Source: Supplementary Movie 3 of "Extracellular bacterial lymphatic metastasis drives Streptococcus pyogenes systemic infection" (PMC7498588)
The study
The authors inject S. pyogenes into the hindlimb muscle of mice and study whether, and by what route, the bacteria leave the injection site, using bacterial counts in organs and microscopy of lymph nodes and vessels.

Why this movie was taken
It is part of the live imaging of the efferent lymphatic vessel that connects the inguinal and axillary lymph nodes. A deeply anaesthetised FVB/n mouse was injected with 10^8 CFU of a hypervirulent strain (H1565, a covR mutant with abundant capsule), stained beforehand with the DNA dye SYTO 62, and the vessel was imaged through a skin flap by confocal microscopy within about 1 h. Blue: lymph, labelled with FITC-dextran injected under the tail skin. Green: the SYTO 62 label of the bacteria (colours are assigned). The legend lists no label for mouse cells. Single panel, time series; frame interval not stated and no clock printed. Scale bar 20 µm.

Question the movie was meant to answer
Is bacterial label seen in this vessel and, if so, where is it and how does it behave relative to the lymph, any cells and the vessel wall?

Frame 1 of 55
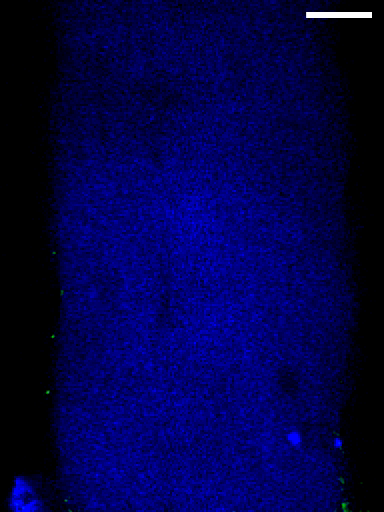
This is a collecting lymphatic vessel carrying lymph from the inguinal node to the axillary node. In such vessels generally, a thin endothelium encloses the lymph, muscle contractions and one-way valves drive it forward, and lymphocytes leaving the node travel with it. Phagocytes often sit in or around the wall. The experiment probes whether streptococci from the hindlimb muscle have passed through the first node, and whether they then travel free in lymph, on cells or at the wall.

The vessel is open and filled: FITC-dextran occupies a lumen roughly 90 µm wide with fairly sharp edges, so the wall appears to be retaining the tracer. Faint dark patches in the lymph, one clearest near the lower right wall, are probably unlabelled cells excluding dextran. Compact dextran-bright bodies inside the lumen, at its edge and just outside the opposite wall may be phagocytes that have taken up tracer, though no cell marker confirms this.

SYTO 62 label is already present as specks of about 1 µm, consistent with single cocci or short chains. They lie along both margins, clustering at the lower right, with none obvious in midstream. One frame cannot show whether they adhere, lie outside the lumen or drift slowly, nor which way lymph flows.

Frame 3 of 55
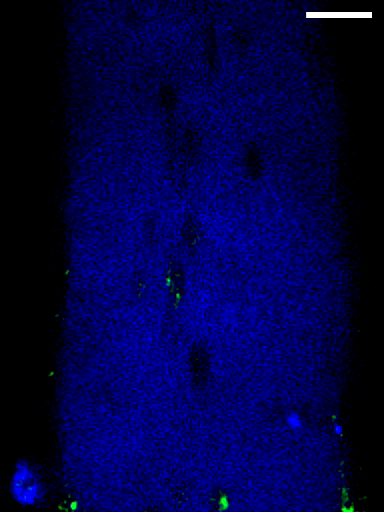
Lymph is now carrying a group of cells through midstream, some of them accompanied by streptococcal label. About half a dozen dextran-excluding gaps, roughly 6 by 12 µm and lengthened along the vessel, appear together in the central lumen. They are probably leukocytes, perhaps stretched by moving during the scan. One gap carries several SYTO 62 specks at its edge and within it, and neighbours carry a few faint ones. Others have none, so not every cell is associated with bacteria. Label this punctate argues against dye simply leaking into host nuclei, but it cannot separate attachment from uptake. Encapsulated bacterial clumps might also exclude dextran.

Three left-margin specks shift about 6 µm along the vessel and slightly inward, roughly with the dextran-bright bodies, suggesting that both are held at the wall or in adjacent tissue. Vessel contraction or tissue movement could explain this. The same shift may have brought the bright clusters at the lower edge into view, so they need not be new arrivals.

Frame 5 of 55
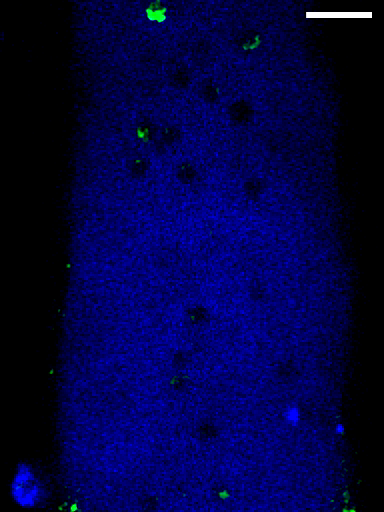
Lymph has carried a different arrangement of cells into view, while bacterial label at the margins stays put. About a dozen dextran-excluding gaps now occupy the central lumen. They are rounder, about 6–7 µm across, as expected for lymphocytes or other small leukocytes. This supports the earlier idea that motion stretched them, so flow was probably slower during this scan. No cell can be matched confidently to the earlier group, so direction remains unresolved.

Roughly half the gaps carry SYTO 62, mostly as one or a few specks at the rim, suggesting cocci on or just inside the cell surface. The unlabelled gaps look the same, which favours host cells over clumps of encapsulated bacteria. A dense mass about 6 µm wide, at the end of the view away from the dextran-bright bodies, shows no clear gap and could be a free bacterial aggregate or a heavily loaded cell.

The left-margin specks and dextran-bright bodies move only about 2 µm or less. A labelled cluster again lies near the same place within the lower lumen, though dimmer. It may be held on the wall or a valve, or a different cluster may be passing; two views cannot decide.

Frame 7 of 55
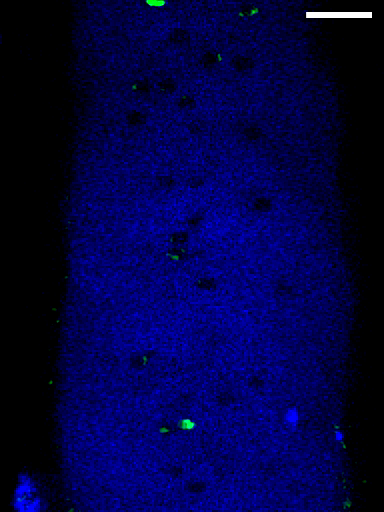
Lymph is now moving slowly enough to follow individual cells, and streptococcal label travels with them away from the dextran-bright bodies. A recognisable group of about eight dextran-excluding cells shifts along the vessel by roughly 10–20 µm, keeping most of its arrangement. One cell keeps its SYTO 62 speck on the same rim, and another labelled cell farther back probably advances nearly 40 µm. Such co-movement supports bacteria attached to or inside leukocytes rather than passing by chance. The dense mass at the leading edge advances only about 3 µm. This gradient from leading to trailing cells, with the trailing ones flattened and closer together, suggests that flow speeded up during the scan.

The margin specks and outer dextran-bright body instead move about 3 µm the opposite way, so they belong to wall or surrounding tissue. The bright body within the lumen barely moves, consistent with a wall-held phagocyte. The lower-lumen cluster has gone from its place, so it was more likely carried by lymph than held. A compact labelled mass now appears in midstream beside a labelled cell, but I cannot tell whether it is free. The flow's anatomical direction remains unknown.

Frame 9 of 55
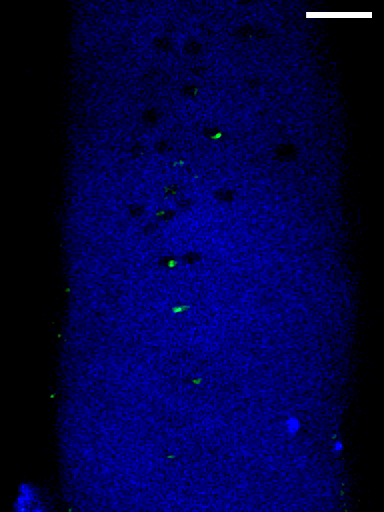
Lymph has brought another set of cells through the lumen, and streptococcal label is still riding with some of them. About sixteen dextran-excluding gaps sit in midstream, and roughly a third carry SYTO 62. One is ringed by several specks, while two hold compact bright patches against one side, suggesting that bacterial load varies from a few cocci to a clump per cell. No cell matches the earlier group convincingly, so lymph probably moved too far between scans to trace individuals.

Farther along the vessel, three labelled particles, up to about 5 µm wide, have no clear gap around them. They could be free chains or small aggregates, or they may sit on cells flattened by fast flow or out of focus.

The left-margin specks keep their spacing as they shift about 4 µm along the vessel, and the luminal dextran-bright body moves nearly 3 µm the same way. Such shared movement fits wall or tissue displacement. The earlier compact midstream mass has gone, so it was probably carried by lymph.

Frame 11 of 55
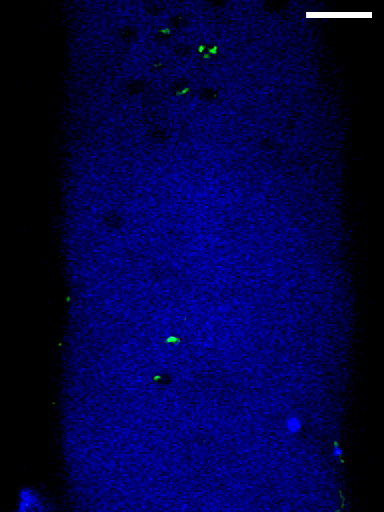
Lymph has replaced the cells in view, and they now arrive unevenly: about ten dextran-excluding gaps crowd one end of the vessel, while the middle is nearly cell-free. No cell can be matched to the previous group, so speed and direction remain unresolved. Streptococcal label still favours cells. One cell bears three or four bright SYTO 62 patches around its gap, probably several attached or partly engulfed clumps, while others have a single patch on one side. Farther along, one labelled cell has a clear gap and a brighter mass has only a faint one, so the earlier particles without clear gaps may also have been on cells.

At the lower right margin, faint specks now resolve as wavy threads about 6 µm long, the form expected of streptococcal chains lying along the wall or just outside it. A small focus or wall shift could have revealed them. The left-margin specks shift together by only 2–3 µm and the luminal dextran-bright body stays put, so both remain held while lymph passes.

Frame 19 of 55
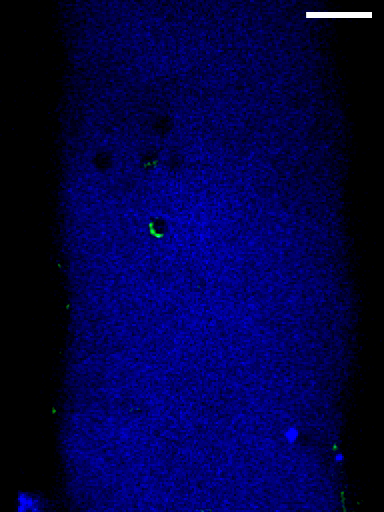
Lymph moves to and fro here, carrying the same cells away from the dextran-bright bodies, nearly stalling, then carrying them back. A loose group crosses the interval in a constant arrangement: a speckled cell, an unlabelled cell ahead of it and others nearer the wall. The speckled cell first advances about 23 µm away from those bodies, then slips back about 2 µm, no more than the tissue's own drift can blur, and finally runs back about 25 µm to near its starting place. A cell nearer the wall covers only about 12 µm out and 12 µm back, as expected if lymph moves fastest in midstream. The luminal dextran-bright body and margin specks shift by only 2–3 µm, so tissue movement cannot explain the reversal.

One crescent-bearing cell accompanies the group at the start and a similar one at the end. Between them its label is not clear, probably because it turned or left focus. In the last scan SYTO 62 wraps roughly half of this cell's rim and leaves its core dark, as expected of cocci attached to or just inside the surface rather than dye in the nucleus. Only about five cells remain clear in midstream, two of them labelled.

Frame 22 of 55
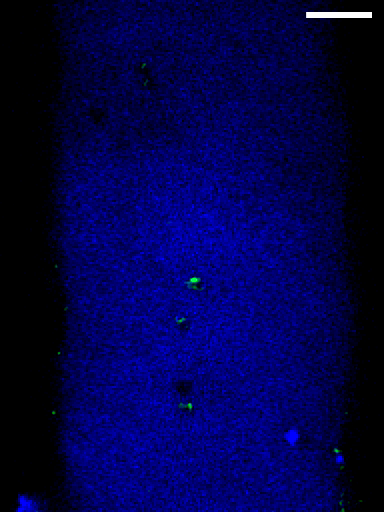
Lymph is carrying labelled and unlabelled cells together in one direction, with no reversal in this interval. A midstream train of three cells (one heavily labelled, one with sparse SYTO 62, one with label just behind its trailing edge) keeps its order while advancing about 31–34 µm, toward the end of the vessel away from the dextran-bright bodies. This is the clearest evidence so far that streptococcal label travels with leukocyte-sized cells.

The crescent-bearing cell first advances about 20 µm, its label changing to two rim patches, probably as it tumbles or shifts focus. A cell nearer one wall moves only about 5 and then 9 µm, as laminar drag would predict, although acceleration during the scan may contribute. One apparent pause is an exactly repeated image, not a lymphatic stall.

Wall-associated specks and the luminal dextran-bright body shift by only about 1 µm or less, confirming that they are held against this flow. Attachment versus uptake, and the flow's anatomical direction, remain unresolved.

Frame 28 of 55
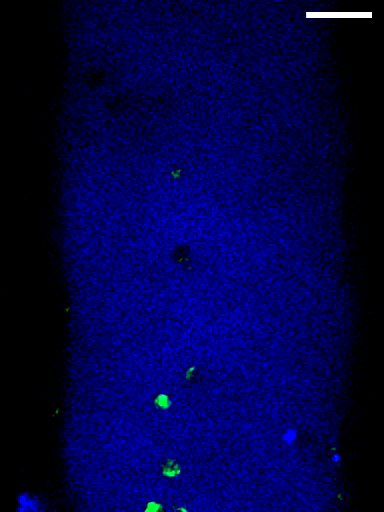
Lymph flow is slackening, and the cells near midstream that carry streptococcal label slow with it. The same cells advance about 24–29 µm, then 10–14 µm, then only 5–10 µm, with no reversal. Flow this pulsatile probably reflects the vessel's contraction cycle. Two unlabelled cells nearer the wall creep only about 1–5 µm per later step, supporting the laminar drag suggested earlier.

The label entering from behind now includes heavier loads: one compact mass about 5 µm wide, and a leukocyte-sized cell dotted across its face with SYTO 62 specks. Those specks fit many cocci engulfed or coating the surface; the compact mass could be a packed cell or a free clump.

The third cell of the train probably bears bacteria. Specks stay at its trailing edge over about 40 µm and finally overlap its rim. The heavily labelled leader fades, more likely by leaving focus than by shedding bacteria.

The luminal dextran-bright body stays put. Some margin specks dim or vanish as the left wall edge shifts inward about 2 µm, so detachment cannot be inferred.

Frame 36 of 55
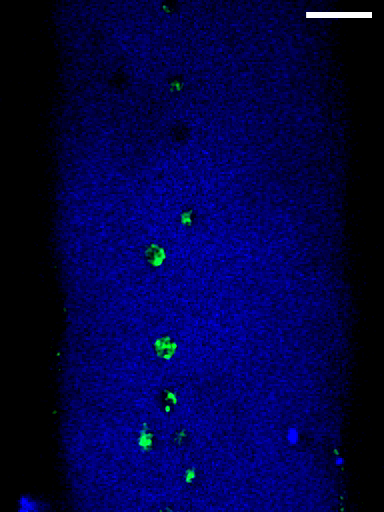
Lymph surges, stalls and then runs backward, carrying the streptococcus-laden cells with it. Cells at the rear of the midstream train first advance about 28–31 µm and those at its head about 15–18 µm, as if flow picked up during the scan. The train then advances roughly 14–30 µm, hovers as its rear cells already slip back by up to about 7 µm, and finally retreats 12–17 µm in the same order. The luminal dextran-bright body and left-margin specks shift only about 1 µm, so tissue movement is not the cause of this second reversal. Relaxation after a contraction, before an upstream valve closes, could produce such backflow. A cell nearer the wall retreats only about 5 µm, again as laminar drag predicts.

Most clear midstream cells now carry SYTO 62. The compact mass I left as a possible free clump now shows a mottled, roughly 6 µm cell-sized outline, so it is probably a loaded leukocyte. Patches change position on several cells as they tumble or leave focus, yet stay with them through the reversal, favouring firm attachment or uptake. In the most mottled cells, some host-nuclear staining remains possible.

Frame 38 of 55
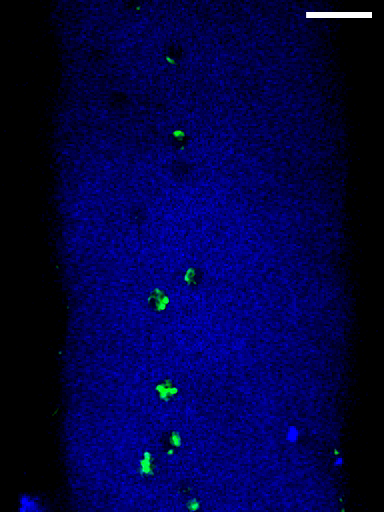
Lymph is still running backward, toward the end of the vessel with the dextran-bright bodies, and the cells bearing streptococcal label go with it. Most midstream cells retreat 9–18 µm in the same order. A labelled cell nearer the left wall moves about 8 µm and an unlabelled one about 7 µm. A faintly labelled cell probably covers 16 µm and closes on the brighter cell ahead, as expected if they lie at different depths in a laminar stream. Wall specks and the luminal dextran-bright body shift by 1 µm or less. This sustained reversal suggests no closed valve is blocking it nearby, but the anatomical direction is still unknown.

SYTO 62 patches rearrange without leaving their cells: one mottled cell becomes a lobed cluster and another opens a dark hollow beside bright clumps, probably through tumbling. Surface-bound or engulfed cocci fit this, though a stained lobed or ring-shaped neutrophil nucleus could look similar in the heaviest cells. No clear bacterial shedding is visible.

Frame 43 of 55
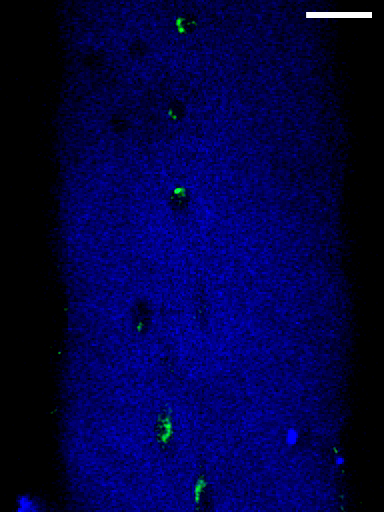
Lymph is still running backward: the reversal nearly stalls, then surges again in the same direction, carrying the label-bearing cells along. Midstream cells first retreat about 3–8 µm, then only 1–2.5 µm. In the final interval, cells at the end away from the dextran-bright bodies move 4–9 µm, one farther along probably moves 20 µm, and the heavily loaded cell about 33 µm. This gradient, with the farthest cells drawn out lengthwise, suggests that flow accelerated during the scan. A renewed pressure change, perhaps from contraction of a neighbouring segment, could drive it.

The ring-labelled cell, whose label opens into a crescent beside a dark core, probably overtakes the loaded cell, as expected if it rides in a faster layer. Another cell keeps its SYTO 62 cap for about 18 µm, so the surge does not visibly strip label away. The missing loaded cells were most likely swept out of view. Left-margin specks and the luminal dextran-bright body remain held.

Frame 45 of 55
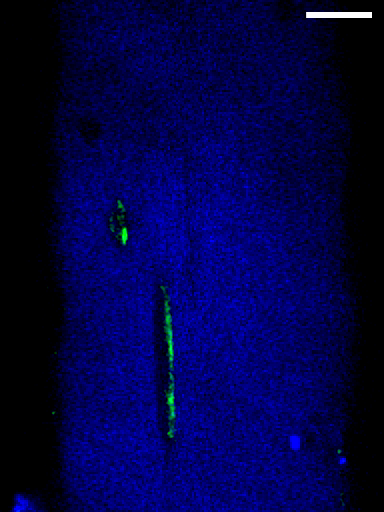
Lymph has sped up sharply, sweeping a streptococcus-bearing cell along the vessel so fast that it is drawn out while being scanned. The SYTO 62 label forms a streak about 46 µm long, flanked along most of its length by a dextran-excluding strip. Together they are only about 6 µm wide, so this is probably one leukocyte with label on one side, moving with the scan, rather than a giant bacterial chain. Stretching fits a continuing surge in the earlier backflow direction, although no cell can be matched confidently to the previous group.

A speckled cell nearer the wall is stretched only to about 14 µm, and an unlabelled one still closer is nearly round, as laminar drag predicts, though acceleration during the scan could contribute. The label stays with its cells, with no clear shedding. Dextran-bright bodies and remaining wall specks shift only 1–2 µm, some slightly outward, perhaps as the vessel relaxes. The pause before this surge is a repeated image, not a stall.

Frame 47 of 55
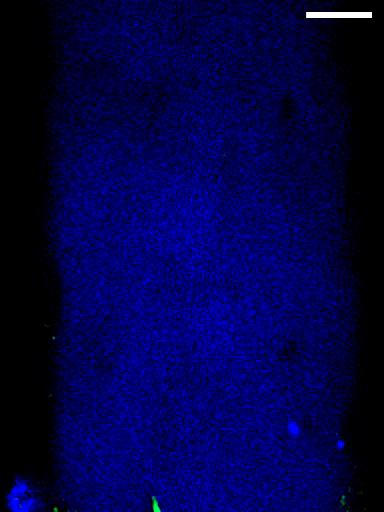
Lymph has swept the label-bearing cells out of the imaged segment, leaving the stream almost free of cells and showing that bacterial delivery here is intermittent. The streaked leukocyte, the speckled one and the unlabelled cell near the left wall are all gone. Only two faint dextran-excluding gaps remain clear, both on the opposite side of the lumen and without obvious SYTO 62. One of them is drawn out lengthwise, about 10 by 5 µm, as cells were during the earlier backflow, so lymph was probably still running toward the dextran-bright bodies. One bright labelled mass now touches that end of the view. It may be one of the lost cells leaving, although no cell can be followed between the scans.

The vessel itself also moved: the luminal dextran-bright body, its neighbour at the margin and the left-margin specks all shift about 4–5 µm the same way along the vessel. Contraction, breathing or tissue drift could cause this, and an accompanying focal change might hide some cells. Specks appearing along the lower right margin were therefore probably brought into view rather than newly deposited. The apparent pause beforehand is again a repeated image.

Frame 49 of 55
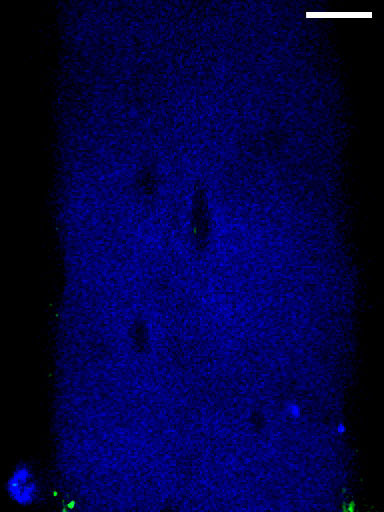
Lymph has brought a sparse new set of cells into the segment, with far less streptococcal label than the earlier groups. Three dextran-excluding gaps are clear and a fourth is faint, but only the one nearest midstream carries SYTO 62: a small speck on its rim and a fainter one near its tip. It spans about 6 by 20 µm, while its neighbours reach about 10 µm, so it is probably a leukocyte drawn out by faster central flow, although two overlapping cells are possible. Cells were drawn out in this way when lymph could be followed running toward the dextran-bright bodies, so it was probably doing so again.

The bright midstream mass has gone, even though tissue movement should have brought it further into view, so lymph probably carried it, most simply out past the nearby end of the view.

The dextran-bright bodies and left-margin specks shift together by about 4–7 µm, consistent with displacement of the vessel and adjacent tissue. Clusters at both lower margins were therefore probably revealed by this shift rather than newly deposited; they could lie on the wall or just outside it. The preceding pause is a repeated image.

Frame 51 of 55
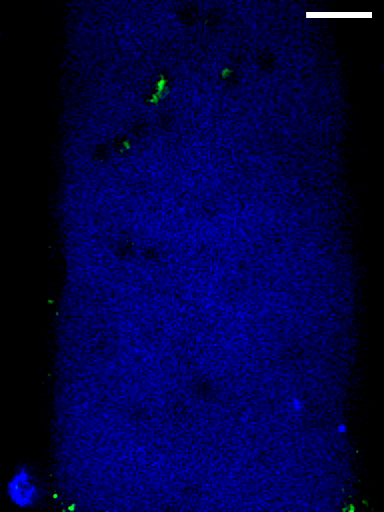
Lymph has brought another label-rich group of cells into the segment, showing again that streptococcal delivery comes in bursts rather than as a steady stream. About ten dextran-excluding gaps are now visible, most gathered toward the end away from the dextran-bright bodies. Two carry compact SYTO 62 patches on one side, and another has only faint specks at its rim. Several neighbours show no clear label, so loading remains uneven.

The heaviest mass, about 6 by 9 µm, has bright clumps curving around a dimmer body. That suggests a loaded leukocyte, though its gap is indistinct and a free aggregate remains possible. It lies obliquely and the nearby gaps are fairly round, so flow was probably slower during this scan. No cell matches the previous group, so direction is unresolved.

Most wall landmarks, including the lower-margin clusters, shift by only about 1 µm, and the luminal dextran-bright body by nearly 2 µm. These clusters therefore appear held on the wall or just outside it while lymph passes. The preceding pause is a repeated image.

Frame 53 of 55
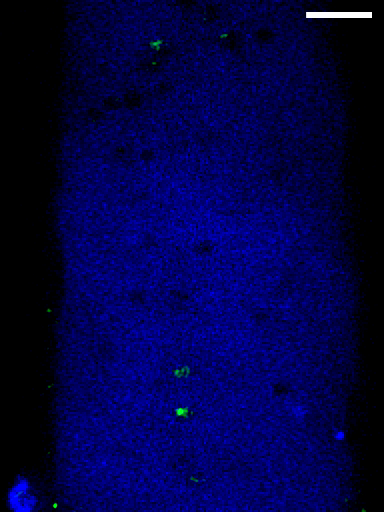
Lymph is again running away from the dextran-bright bodies, and it brings streptococcal label in with its cells. The group at the leading end keeps its arrangement while advancing about 7–13 µm. An unlabelled pair farther back moves about 29 µm, and a midstream cell behind it probably 43 µm. This gradient suggests that flow accelerated during the scan, perhaps as a neighbouring segment contracted. The flattened gaps fit cells moving against the scan.

Three labelled bodies enter midstream from behind: one mottled with hollow centres, one compact and bright, and one faint. None has a clear gap, so heavily loaded leukocytes and free aggregates both remain possible.

The heaviest earlier mass now appears as a patch and a speck beside a faint gap, favouring a tumbling leukocyte over a free clump. Another cell loses most visible label, probably by rotating out of focus. Wall landmarks shift about 2–3 µm against the flow, carrying most lower-margin label out of view without implying detachment. The luminal dextran-bright body also dims by about a third while its neighbour at the margin does not, so it is probably slipping out of focus.

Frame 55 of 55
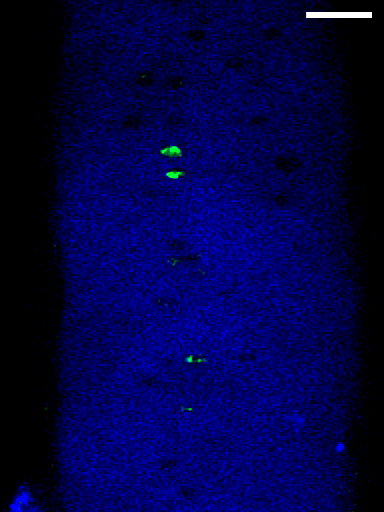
Lymph continues to surge away from the dextran-bright bodies, carrying a string of label-bearing cells along midstream. The three labelled bodies that had just entered, with several unlabelled cells around them, can be matched tentatively to a similar arrangement about 64–72 µm ahead. The match relies on position, since label brightness has changed. The two leading bodies are intensely labelled and only 2.5–4 µm long along the vessel, but about 6 µm across it, as expected of cells moving against the scan. Dark dextran-excluding margins are visible beside the second, favouring a loaded leukocyte over a free clump. Stained host DNA could contribute to such solid signal.

Behind them come a gap edged by several SYTO 62 patches and a short labelled thread without a clear gap, possibly a free chain. The luminal dextran-bright body shifts about 3.5 µm against the flow, as tissue movement would produce.

Overall, streptococcal label in this vessel travels mostly with cells, in bursts and sometimes backward. Attachment versus uptake, and the flow's anatomical direction, remain unresolved.

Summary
This collecting vessel carries lymph and suspended cells from the inguinal toward the axillary node, and streptococcal label rides with some of those cells. No clock is printed, so times are frame numbers. In frame 1 SYTO 62 lay only along the margins. From frames 3–11, leukocyte-sized, dextran-excluding cells crossed midstream, some with label on their rims and many without; between frames 5 and 7 they could be followed moving away from the dextran-bright bodies. Over frames 13–19 one group moved out about 23 µm, stalled and came back. Over frames 19–28 a train moved away from those bodies, then slowed. Lymph surged again to about frame 32, stalled, and ran backward from about frame 34 to at least frame 43, with most clear midstream cells labelled. Around frame 45 a cell was streaked by fast flow, and by frame 47 the stream was nearly empty. New labelled groups arrived in frames 51–55, again moving away from those bodies. Cells near the wall generally moved more slowly, as laminar drag predicts. The margin specks shifted only with the tissue. The mid-segment lumen stayed within about 77–85 µm, with no narrowing matching each surge, so pumping elsewhere, breathing or valves probably drive the pulses; none was seen directly.

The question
Largely answered. Bacterial label is clearly present in the vessel. Most visible luminal label accompanies leukocyte-sized cells and moves with lymph in both directions (frames 13–43, especially 36). Rim specks, crescents and caps beside a dark core (frames 5, 19, 41) suggest cocci on the cell surface. The paper's companion three-dimensional movie shows similar caps of chains outside leukocytes in an efferent lymphatic, and a review describes streptococci both free and associated extracellularly with leukocytes there (PMC8750085). This movie alone cannot exclude uptake. Dye transfer to host DNA is unlikely for rim label, since the paper reports that blood cells stained directly with SYTO 62 show nuclear rather than punctate staining; it is less certain for the fullest mottled cells. Smaller amounts sit along the margins (frames 1, 11, 49), on the wall or just outside it. A few particles without clear gaps, such as the short thread in frame 55, could be free chains, and free bacteria may be undercounted because small, fast objects are easily missed. Viability is not shown. Most movement that can be followed is away from the dextran-bright bodies, so that is probably the forward direction, but no anatomical landmark confirms it.

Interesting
Lymph reversed twice (frames 15–19 and about 34–43), carrying labelled cells back. Reversal itself is certain. The paper's lymph-flow movie, whose legend mentions no bacteria, also shows surges that decay into brief, slow backflow, and modelling predicts retrograde flow when downstream segments contract while upstream valves are closing (PMC11141778). Backflow therefore need not mean infection damage; whether infection, anaesthesia or the skin flap prolonged it here is a guess. Uninfected controls with valve and muscle reporters would test this.

Loading is uneven: neighbouring cells carry no label, a few specks or a nearly full mottled pattern (frames 9, 36, 51). Particular leukocytes may bind streptococci; the review reports binding to lymphocytes and other cells and suggests CD44, a hyaluronan receptor, as a possible partner for the capsule (PMC8750085). I am confident of the unevenness, not of its cause. Cell-type reporters, fluorescent-protein bacteria and outside-only antibody staining would separate binding, uptake and dye transfer.

The dextran-bright body in the lumen holds its place while labelled cells pass and shows no obvious bacterial label, though it dims in frames 51–55, probably by leaving focus. It may be a phagocyte that takes up tracer but captures few encapsulated streptococci. Confidence is low, since its identity and contact with bacteria are unknown. Macrophage labelling and an acapsular comparison would test this.

